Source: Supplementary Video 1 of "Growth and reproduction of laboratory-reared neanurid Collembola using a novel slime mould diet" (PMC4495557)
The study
The authors keep springtails (Collembola) of the family Neanuridae in the laboratory and test how diet affects them. Neanurids have 'suctorial' mouthparts without a molar plate, unlike most springtails. The main species is Neanura muscorum; other neanurids from several tribes were also kept. Foods used are the slime mould Physarum polycephalum (grown on agar with oats) and algae-covered plane tree bark.

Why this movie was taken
It illustrates the cultured animals. It is an edited montage of video clips and still photographs of a selection of neanurid species kept on a combined bark and slime mould diet, opening with a title card. No genetic changes or fluorescent markers are described. Cultures were kept in closed 70 ml containers on damp plaster of Paris and charcoal (9:1), at about 15 °C with 12 h light and 12 h dark. The species in each clip, the magnification, the playback speed and the time between clips are not stated; many consecutive frames are identical.

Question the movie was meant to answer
What do these neanurids look like, and what do they do in culture with these materials?

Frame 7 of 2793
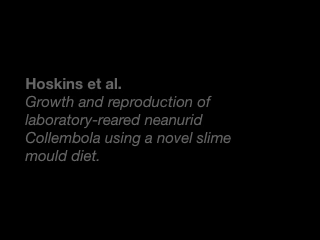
The system is a small soil food chain: neanurid springtails, the plasmodial slime mould Physarum polycephalum, and algae-covered bark. Most springtails bite off particles and grind them against a molar plate, which neanurids lack. In other work one neanurid, Crossodonthina, inserts the tip of its buccal cone into Physarum plasmodia and veins and sucks out protoplasm with head and body held still, but another, Yuukianura szeptyckii, grasps particles with its maxillae and did not feed on the slime mould [PMC12284588]. Lacking the plate therefore makes a soft or fluid meal likely, but does not guarantee that every species here will take Physarum. A plasmodium suits a sucking feeder, because it is one giant multinucleate cell of streaming cytoplasm bounded by slime and membrane, with no rigid wall to crush. Algal cells on bark are walled and may be harder to exploit, though bark also supplies microbes and shelter. Springtails in general exchange water and gas across a thin cuticle, which is why the damp plaster and charcoal matter, and they keep moulting as adults, so nutrition feeds growth, cuticle renewal and egg production together.

The study asks whether diet limits these animals in culture; this montage can show their form and behaviour, but it has no diet control of its own. No animal is visible yet: the frame holds only a title card, which names growth and reproduction on a slime mould diet as the subject. It states the authors' claim and is not evidence of feeding, growth or breeding, so the animals' condition remains unknown.

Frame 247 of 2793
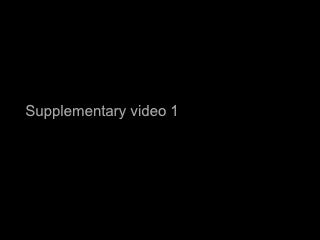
The springtails and their slime mould have still not appeared, so this stretch adds nothing about how the animals feed, move, grow or breed: one title card simply gives way to another that labels the clip as Supplementary video 1. No biological time can be read from it either, because the cards are edited in and the culture is not being filmed.

The idea that suctorial mouthparts suit a soft, wall-less plasmodium therefore stays untested. When animals do come into view, the most direct support would be a neanurid holding its mouth cone against plasmodium. Eggs or juveniles beside adults would point to breeding in culture, though since these cultures receive bark as well as slime mould, such sights alone could not say which food paid for them.

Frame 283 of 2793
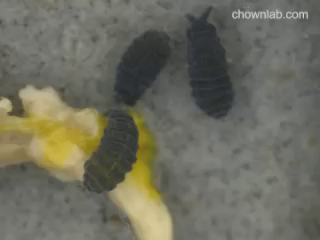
Neanurids and slime mould are now together: one springtail lies across the pigmented plasmodium, and a second points its narrower end, probably its head, at the plasmodium's edge. Both may be feeding, since a suctorial feeder would press its ventral mouth cone into the soft cytoplasm, but their bodies hide the mouthparts, so resting or exploring is equally possible. The third animal faces away onto the bare culture floor, its short antennae extended, probably sampling odour and moisture. The pale lumps carrying the plasmodium are probably its agar or oat substrate.

All three animals are plump, darkly pigmented and clearly segmented, with flexible folds between segments that let the trunk bend and probably swell with food or eggs. A lighter patch toward the presumed rear of the animal on the plasmodium could be gut contents showing through the cuticle, but surface sheen could look similar. None of them visibly moves as the clip fades in, so ingestion is not yet shown.

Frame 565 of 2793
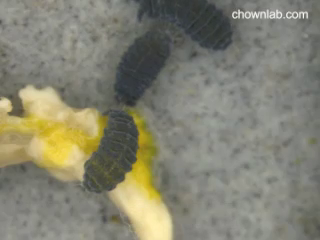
The clip identifies these animals as Neanura muscorum, and they are doing two different things: two stay at the slime mould while the third explores. The walker first edges forward slowly, swinging its head from side to side with antennae spread, probably comparing odour and moisture. It then speeds up and bends its trunk to curve past the rear of its neighbour, the segmental folds letting a stout body turn tightly. It walks throughout; Neanura has lost the jumping organ, so short legs are its only transport.

The other two hold position against the plasmodium, which fits sustained suction feeding but also rest, as no mouthpart is exposed. The plasmodium neither retreats nor visibly shrinks, though sips could be too small to see. The patch on the rear of the animal lying across it now clearly shares the plasmodium's hue, making sheen less likely; ingested pigment showing through the cuticle is plausible, but smeared slime mould or pigment in the animal itself could look the same.

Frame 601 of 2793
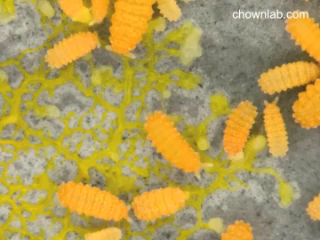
A different neanurid, not named so far, is now gathered on and beside *Physarum*. This plasmodium has spread off its food into a branching vein network, which in other work carries cytoplasm back and forth by rhythmic contraction. Its outer branches end in swollen lobes, probably local pools of cytoplasm, though whether they are advancing, retreating or left by grazing cannot be told. For a suctorial feeder, such veins would be fluid-filled food at floor level.

Several animals have their heads, marked by short pale antennae, at or near veins, but no mouth contact is visible. The animals lack *Neanura muscorum*'s dark pigment, and rows of knobs, probably seta-bearing cuticular tubercles, scallop their sides. They differ greatly in body size, and the smaller ones tend to be paler, so juveniles may be mixed with adults; this hints at breeding in culture but does not prove it. The scene has only just faded in and no animal has moved clearly, so this moment shows association with the plasmodium and cannot yet separate feeding from rest.

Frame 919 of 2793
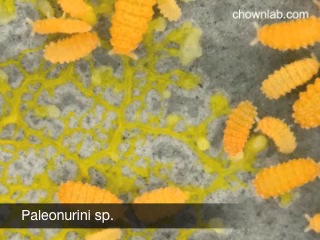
The springtails, captioned Paleonurini sp., divide between feeding sites that seem to hold some animals and open floor that others search. One large springtail walks antennae-first off the vein network, swings round and stops over the outermost branch. A paler, smaller one bends until its antennae reach the rear flank of a neighbour. Another clambers over the back of a companion and doubles back beside it; the companion tilts under the contact, then settles again without leaving. A further large animal walks into the group antennae-first from beyond the plasmodium. The repeated contact without obvious flight suggests tolerance of crowding, perhaps with touch and chemical sensing.

Several others barely shift, including one whose head stays at a vein junction by the swollen lobes and whose trunk does not move detectably while others walk around it. That fits prolonged suction: *Crossodonthina*, another neanurid, keeps head and body still while it draws protoplasm from *Physarum* [PMC12284588]. Its mouth cone is hidden, however, so rest remains possible. The departing animal uncovers a patch of nearly bare floor beside an intact vein. It may have grazed there, but *Physarum* also leaves natural gaps. The exposed network keeps its layout, so neither retreat nor steady depletion is detectable.

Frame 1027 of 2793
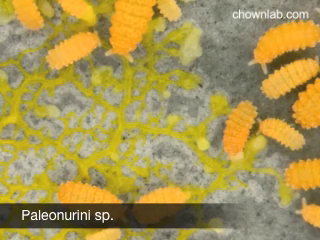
The *Paleonurini* keep a steady exchange at the slime mould: some hold their places while others leave, turn or arrive. The large animal over the outermost branch walks head-first onto bare floor, uncovering a continuous vein that ends in a swollen lobe. Its weight and legs evidently did not sever the plasmodium, and because its head pointed away, this stop now looks more like passage or rest than feeding on that vein. Another animal edges into view antennae-first, toward the newly exposed lobe, probably searching.

The small pale springtail keeps its antennae by its neighbour's rear while its trunk straightens, so body posture changes without breaking contact. A large one bends and swings its antennae toward a companion, and another turns away from the animal it had lain beside. Nobody visibly flees or attacks, which supports tolerance of crowding.

The animal at the vein junction stays put, consistent with prolonged feeding, though no swallowing or depletion is visible.

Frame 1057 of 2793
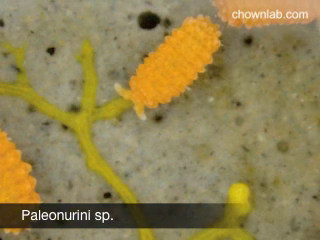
The montage dissolves to a closer view of *Paleonurini*, giving the best candidate for feeding so far: one springtail has its head over a short *Physarum* branch, with its pale antennae spread to either side. A suctorial mouth cone sits under the head in this position, so it could be drawing cytoplasm from the vein. The animal holds still as the view appears, but the cone is hidden and no swallowing shows, so tasting or resting remains possible.

No vein emerges on the far side of its body. The branch may end beneath the head, perhaps shortened by feeding, or continue hidden under the trunk. A neighbouring branch also ends bluntly with no animal on it, so the plasmodium may simply be growing or withdrawing there.

The close view shows rounded tubercles covering the back, supporting my earlier reading of the scalloped sides. The disappearance of the crowd is an edit, not dispersal or grazing.

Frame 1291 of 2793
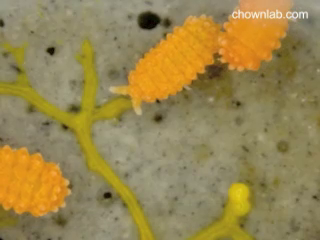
The *Paleonurini* at the short branch lifts its head off the plasmodium and then returns, so the food site keeps drawing it back. For the first half of this stretch its head and trunk stay still over the vein, the posture in which *Crossodonthina*, another neanurid, sucks protoplasm from *Physarum* [PMC12284588]; this is the part that best fits feeding. It then draws its head back by roughly a seventh of its body length while its hind end stays put, and one antenna rests on the branch tip before the head swings close to it again. This could be a shift of the mouth cone between sips or renewed tasting, and no mouthpart or swallowing shows.

The brief withdrawal exposes the tip and settles one question: the branch ends at the head and does not run on under the trunk. It does not visibly shorten, so grazing is unproven.

A second springtail enters antennae-first, then curls round in a tight turn and heads away, its rear brushing the feeder's rear. The feeder begins to withdraw as this neighbour's flank closes in but before they clearly touch, so a disturbance sensed through setae or floor could have prompted it. It swings back while still in contact, so touch itself did not drive it off, which supports tolerance. A third animal swings its antenna-free, presumably rear end toward the veins.

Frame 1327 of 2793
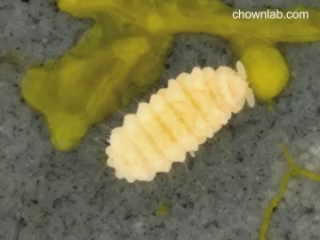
A different, unnamed neanurid now gives the most suggestive internal evidence of feeding so far. Its body is almost unpigmented, and the middle of its trunk carries a tint close to the plasmodium's hue, strongest in the folds between segments, where cuticle is probably thinner. The gut runs through this region, so this could be swallowed *Physarum*, although yolk, fat body or the animal's own pigment could look similar. Its head and short antennae meet a swollen plasmodial lobe, where a mouth cone could tap pooled cytoplasm, but no swallowing shows and the scene has only just appeared, so nothing can yet be said about how long it stays.

A thread below the lobe points across a gap toward a thin vein. A connection may have been grazed away or withdrawn by the plasmodium, or may never have existed.

Before the cut, the *Paleonurini* feeder kept its head at the branch tip while its antennae shifted across it, and its neighbour walked off, breaking contact without dislodging it.

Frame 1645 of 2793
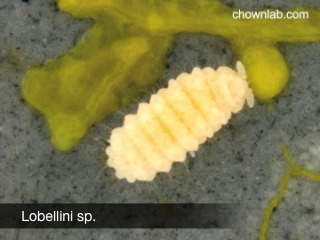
The pale springtail, now identified as Lobellini sp., shows no detectable activity. Its antennae, setae, trunk and the plasmodial lobe all keep exactly the same arrangement, so this is probably a still photograph: the animal is caught with its head at pooled cytoplasm, but whether it stayed to feed is unknown. Tribe alone does not decide the matter, because in other work one member of the Lobellini, *Crossodonthina*, sucks *Physarum* protoplasm while another, *Yuukianura szeptyckii*, did not feed on it [PMC12284588].

The tint remains confined mainly to the mid-trunk and fades toward the head and rear. That fits a filled midgut seen through unpigmented cuticle, but yolk or fat body remains possible. Its slight strengthening accompanies the end of the fade-in, so it is not evidence of filling.

Long, fine setae fan out from the tubercles along its sides and rear. In Neanurinae generally, tubercles and stiff setae form a mechanical barrier against predators, reinforced by repellent secretions [PMC11432141], a useful defence for a slow animal with no jumping organ. These setae could also sense touch before anything reaches its soft body.

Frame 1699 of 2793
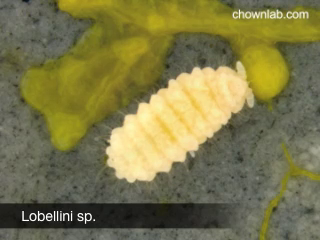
The Lobellini springtail and the plasmodium again show no biological change: its antennae, setae and one visible leg tip keep the same arrangement against an unaltered lobe. This strengthens the reading of a still photograph, so the picture records an association with *Physarum* but cannot show how long the animal stayed or whether it swallowed anything. Living plasmodium would normally pulse as its cytoplasm shuttles, but a frozen picture cannot reveal that either, so the lobe's constancy does not mean it resisted grazing.

The mid-trunk tint pales slightly at the very end, while faint mottling appears over the body. This is probably the start of another dissolve, so it should not be read as gut contents moving or emptying. Swallowed slime mould, yolk and fat body all remain possible sources of the tint.

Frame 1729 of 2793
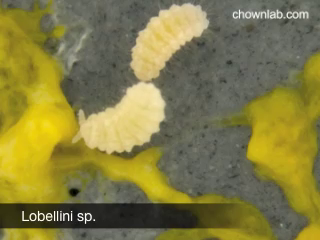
Living Lobellini replace the probable still. One springtail holds its head, with antennae spread, at the edge of a thick *Physarum* mass. It is placed to feed on dense cytoplasm, but its mouth cone is hidden and no swallowing shows. A second, curved into a C, shifts its trunk sideways by a small fraction of its body length, so its nearer end slides along the first one's rear. Neither end shows clear antennae, so whether it is inspecting its neighbour or simply walking past is uncertain. The animal at the food barely moves, only its rear edge shifting slightly.

Both animals lack dark pigment, but the mobile one carries a warmer tint in its folds. That could reflect different gut filling, though yolk, fat body or moult stage could also differ.

Across the floor, a plasmodial tip tapers into a faint film, possibly slime left by withdrawal or the remains of a grazed branch. No loss is seen happening.

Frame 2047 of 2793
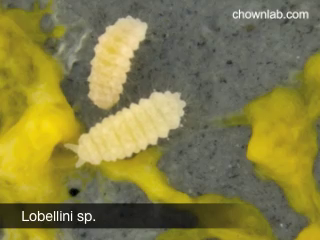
The paler Lobellini leaves its food edge, searches and reaches another part of the same plasmodium, so its stillness before was only a pause. It first swings its head and spread antennae off the mass onto bare floor, and its curled trunk opens. It then straightens, sweeps its head back and walks across the base of a branch until its antennae reach the junction with the thick mass. This fits sampling by antennal taste or smell between feeding sites, but no mouthpart or swallowing shows. The edge it left has no visible scar.

The second springtail loses contact with its neighbour's rear as that animal turns, then uncurls and creeps toward its flank. Its nearer end leads, so its head is probably there with antennae hidden, though backing up is possible. Its far end favours the same reading, since it carries pale lobes and a fan of long setae like its neighbour's rear. Its tint, now clearest along the mid-trunk midline, travels with it. That favours gut contents, although yolk or fat body remains possible.

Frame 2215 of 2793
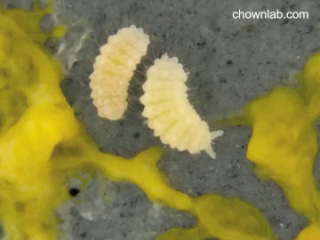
The paler Lobellini gives up the junction after only a short stop and resumes searching. It first draws its head back, then sweeps its antennae along the connecting branch and out over bare floor toward the next *Physarum* mass, ending near its tapered tip but not touching it. Its rear moves much less than its head, so this is mainly a pivot. Pale leg tips reach out from its flank as the trunk bends, and the folds open on the outer side while the inner side shortens.

The branch it had covered is continuous, with no visible bite or collapse. Any meal there was too small to see, or the animal was only sampling.

The second springtail flexes and creeps slightly, with the same antenna-less end leading. That still suggests a hidden head, without proving it. As the two bodies come alongside, their long setae bridge the gap, which could signal touch, yet neither recoils.

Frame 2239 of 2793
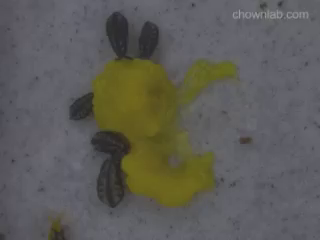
A new group of neanurids, dark and not yet named, is arranged around a *Physarum* mass as if around a shared meal. Two taper toward its margin with their broader ends outward, so they are probably head-in, where suctorial mouth cones could reach cytoplasm. A third is partly tucked against the side. Two more touch each other at the junction with a second lobe, consistent with the contact tolerance seen in the *Paleonurini*. Attraction to food could gather them this way, but so could placing animals and slime mould together. No mouthparts or swallowing show, and nothing moves detectably yet, so this could be a still. The plasmodium also extends a thin, net-textured sheet with no animal on it, which may be an exploring front or a thinned remnant.

Before the cut, the paler Lobellini kept creeping forward and straightening, bringing its antennae to or very near the neighbouring plasmodium's tapered tip. That supports continued searching between food sites, but the scene ends before any feeding could be judged.

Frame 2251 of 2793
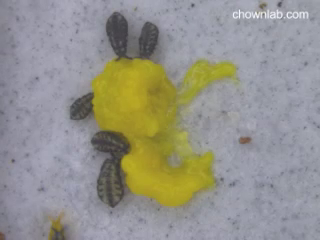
The dark neanurids keep their places around the *Physarum*, and neither they nor the plasmodium changes position or shape as the scene fades in, so feeding behaviour still cannot be judged. The fuller exposure does strengthen the head-in reading for one animal: its short dark antennae spread in a V exactly where its narrow end meets the mass. Its mouth cone would lie just beneath them, against or very near the cytoplasm, but it stays hidden.

Paler bands now separate the dark segments, widest in the animal beside the lower lobe. Thin cuticle between pigmented plates probably makes them, and a gut or ovary swollen with food or eggs could stretch them wider, though natural patterning would look the same.

A faint colourless film lies on the floor between the mass and the net-textured sheet. It could be slime left by withdrawing plasmodium, which slightly favours a thinned remnant over an advancing front, but surface moisture could look similar.

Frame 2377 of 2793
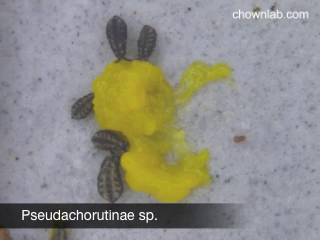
The dark springtails, now captioned Pseudachorutinae sp., show no detectable activity: animals, antennae and plasmodial lobes keep the same mutual arrangement as the view slowly widens, so this is probably a still photograph. It cannot show whether they stayed, fed or rested, and the unchanged *Physarum* says nothing about resistance to grazing.

The identification still broadens the picture. In other work, Pseudachorutinae are a separate neanurid subfamily from the earlier animals, often with slender, stylet-like mouthparts suited to fluid food. Their outlines here look smooth, without the *Paleonurini*'s large knobs.

The pale bands in the animals by the lower lobe are interrupted by a dark midline. Stretched membrane should be pale right across the back, so natural pigment patterning now seems likelier than swelling with food or eggs. At the view's edge, another dark, segmented body is flanked by separate slime mould, probably a further individual at its own food patch.

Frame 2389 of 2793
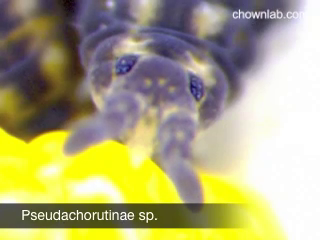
A Pseudachorutinae springtail faces the *Physarum* with what is probably its mouth cone exposed, the clearest feeding posture so far. A pale, tapering projection between the antennal bases reaches down to, or just over, the plasmodium. A suctorial feeder would bring its stylet-like mouthparts to the cytoplasm through such a cone, although this could be unpigmented front of the head, and its tip is too blurred to prove contact or piercing. Both antennae overhang the food, where they could taste or smell it, while the dark eye patches each hold a cluster of simple ocelli, probably detecting light and shade more than images.

A second dark animal lies close alongside at the same margin, supporting tolerance of crowding. The pale patches sit in sharply bounded gaps in the body pigment, further favouring natural patterning over swelling. The neighbour's patches look closer to the plasmodium's hue, but light reflected from the food could tint them. Neither animal moves once the view dissolves in, so swallowing remains unshown.

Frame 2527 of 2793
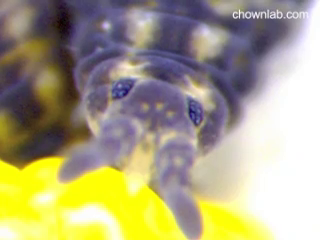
The Pseudachorutinae springtail and its *Physarum* show no detectable activity: head, antennae, pale projection, neighbour and plasmodial margin drift together as one rigid picture, so this is probably a panned still photograph. The stillness noted earlier should therefore not be read as sustained feeding. The projection keeps the same relation to the plasmodium, which leaves its identity as a mouth cone, and any piercing or swallowing, unproven.

The anatomy still suits close-range food assessment. The stout antennae end in rounded tips, one now fully uncovered over or beside the slime mould. In other springtails the last antennal segments carry taste, smell and touch receptors, so this animal could probably sample the surface around its mouth as it feeds. Three small pale spots form a shallow triangle between the eye patches; they are probably pigment-free cuticle over seta bases or muscle attachments, though they could mark simple frontal light receptors, which some springtails have.

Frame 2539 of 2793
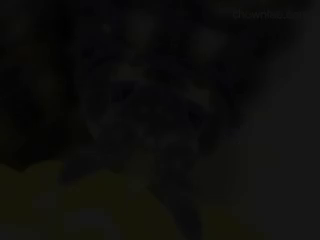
The Pseudachorutinae springtail and its *Physarum* show no biological change before the scene ends. The antennae, pale projection, neighbour and plasmodial margin keep the same arrangement as everything darkens together in a fade-out, so the darkening is not loss of pigment or of slime mould. This fits the still-photograph reading and leaves feeding in this group unproven: the animal is placed to take cytoplasm, but no piercing or swallowing is recorded.

The neighbour's body patches do offer a small clue about their tint. They are palest farthest from the food and broadly closer to the plasmodium's hue toward it, with one patch coloured mainly on its lower side. That modestly favours light reflected from the slime mould over swallowed pigment seen through the cuticle, although gut contents or natural pigment remain possible.

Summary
Neanurid springtails lack a grinding molar plate. In other work one, *Crossodonthina*, inserts its buccal cone into *Physarum* and sucks protoplasm with head and body still, while *Yuukianura szeptyckii* did not feed on it (PMC12284588). *Physarum*, a wall-less multinucleate plasmodium, offers soft cytoplasm that needs no crushing. After the title cards (frames 7-247), *Neanura muscorum* appeared at the slime mould: by frame 565 one animal had walked off, bending tightly, while two stayed still. *Paleonurini* of mixed sizes left, searched and made contact around a vein network without visible flight, while one kept its head at a vein junction without detectable movement (601-1027). In a closer view one held still at a branch tip, drew its head back as a neighbour approached, touched the tip with an antenna and swung back while the neighbour still brushed its rear (1057-1327). A Lobellini lay head-to-lobe in a probable still (1327-1699). In the live clip that followed, one moved from site to site, apparently sampling with its antennae, while a second crept alongside (1729-2239). Pseudachorutinae were grouped at plasmodium in probable stills, one with a possible mouth cone exposed (2239-2539). Swallowing, grazing loss, growth and egg-laying were never seen. The clips are edited together, so frame numbers give order, not biological duration.

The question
The movie answers partly. It shows appearance clearly: *N. muscorum* is plump and dark (283-565), *Paleonurini* are knobbly and lack that dark pigment (919-1291), Lobellini are nearly unpigmented with long setae (1645), and Pseudachorutinae are smooth-outlined and dark with pale patches (2251-2527). Behaviour is shown moderately well: the animals gather at *Physarum*, walk, search with their antennae and tolerate contact (565, 919-1291, 1729-2215). Feeding is best suggested by *Paleonurini* holding still with the head at a vein or branch tip (601-1027, 1057-1164), the posture of known suction, but rest looks the same from above and ingestion is not demonstrated. No animal was clearly seen using bark. Without eggs, moults, repeated measurements or a diet control, the movie cannot show that slime mould supports growth or reproduction. The authors' supplementary table lists *N. muscorum* at generation F4, so breeding in culture is recorded there, but on bark and slime mould combined.

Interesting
1. Lobellini carry a mid-trunk tint near the plasmodium's hue, and in the live clip it travels with the animal (1327-1645, 2047). It could be swallowed *Physarum* in the midgut. Confidence is moderate to low, since yolk or fat body could look similar and not every member of this tribe eats *Physarum*. Compare starved and fed animals, then dissect guts and test them for *Physarum* DNA.

2. *Paleonurini* and Lobellini repeatedly touch or lie close without visible recoil, even at food (919-1291, 2047-2215). The one possible reaction is the branch-tip feeder's withdrawal, which began as a neighbour closed in but reversed during contact (1164-1291). This could mean tolerance of crowding, or aggregation by odour or touch. I am fairly confident of tolerance in these clips, but not of attraction. Offer paired shelters with and without conspecific odour, and compare spacing with and without food.

3. *Physarum* keeps continuous veins where springtails had stood: one outer vein and lobe look the same before and after an animal covered them, and the exposed network area varies by under 2% in that clip (631-1027). Yet one branch ends at a feeder's head and another ends bluntly with no animal (1057-1291). Grazing may be light or quickly sealed, or the plasmodium may withdraw on its own. Confidence is low. Time-lapse matched plasmodia with and without springtails, measuring vein loss and streaming.

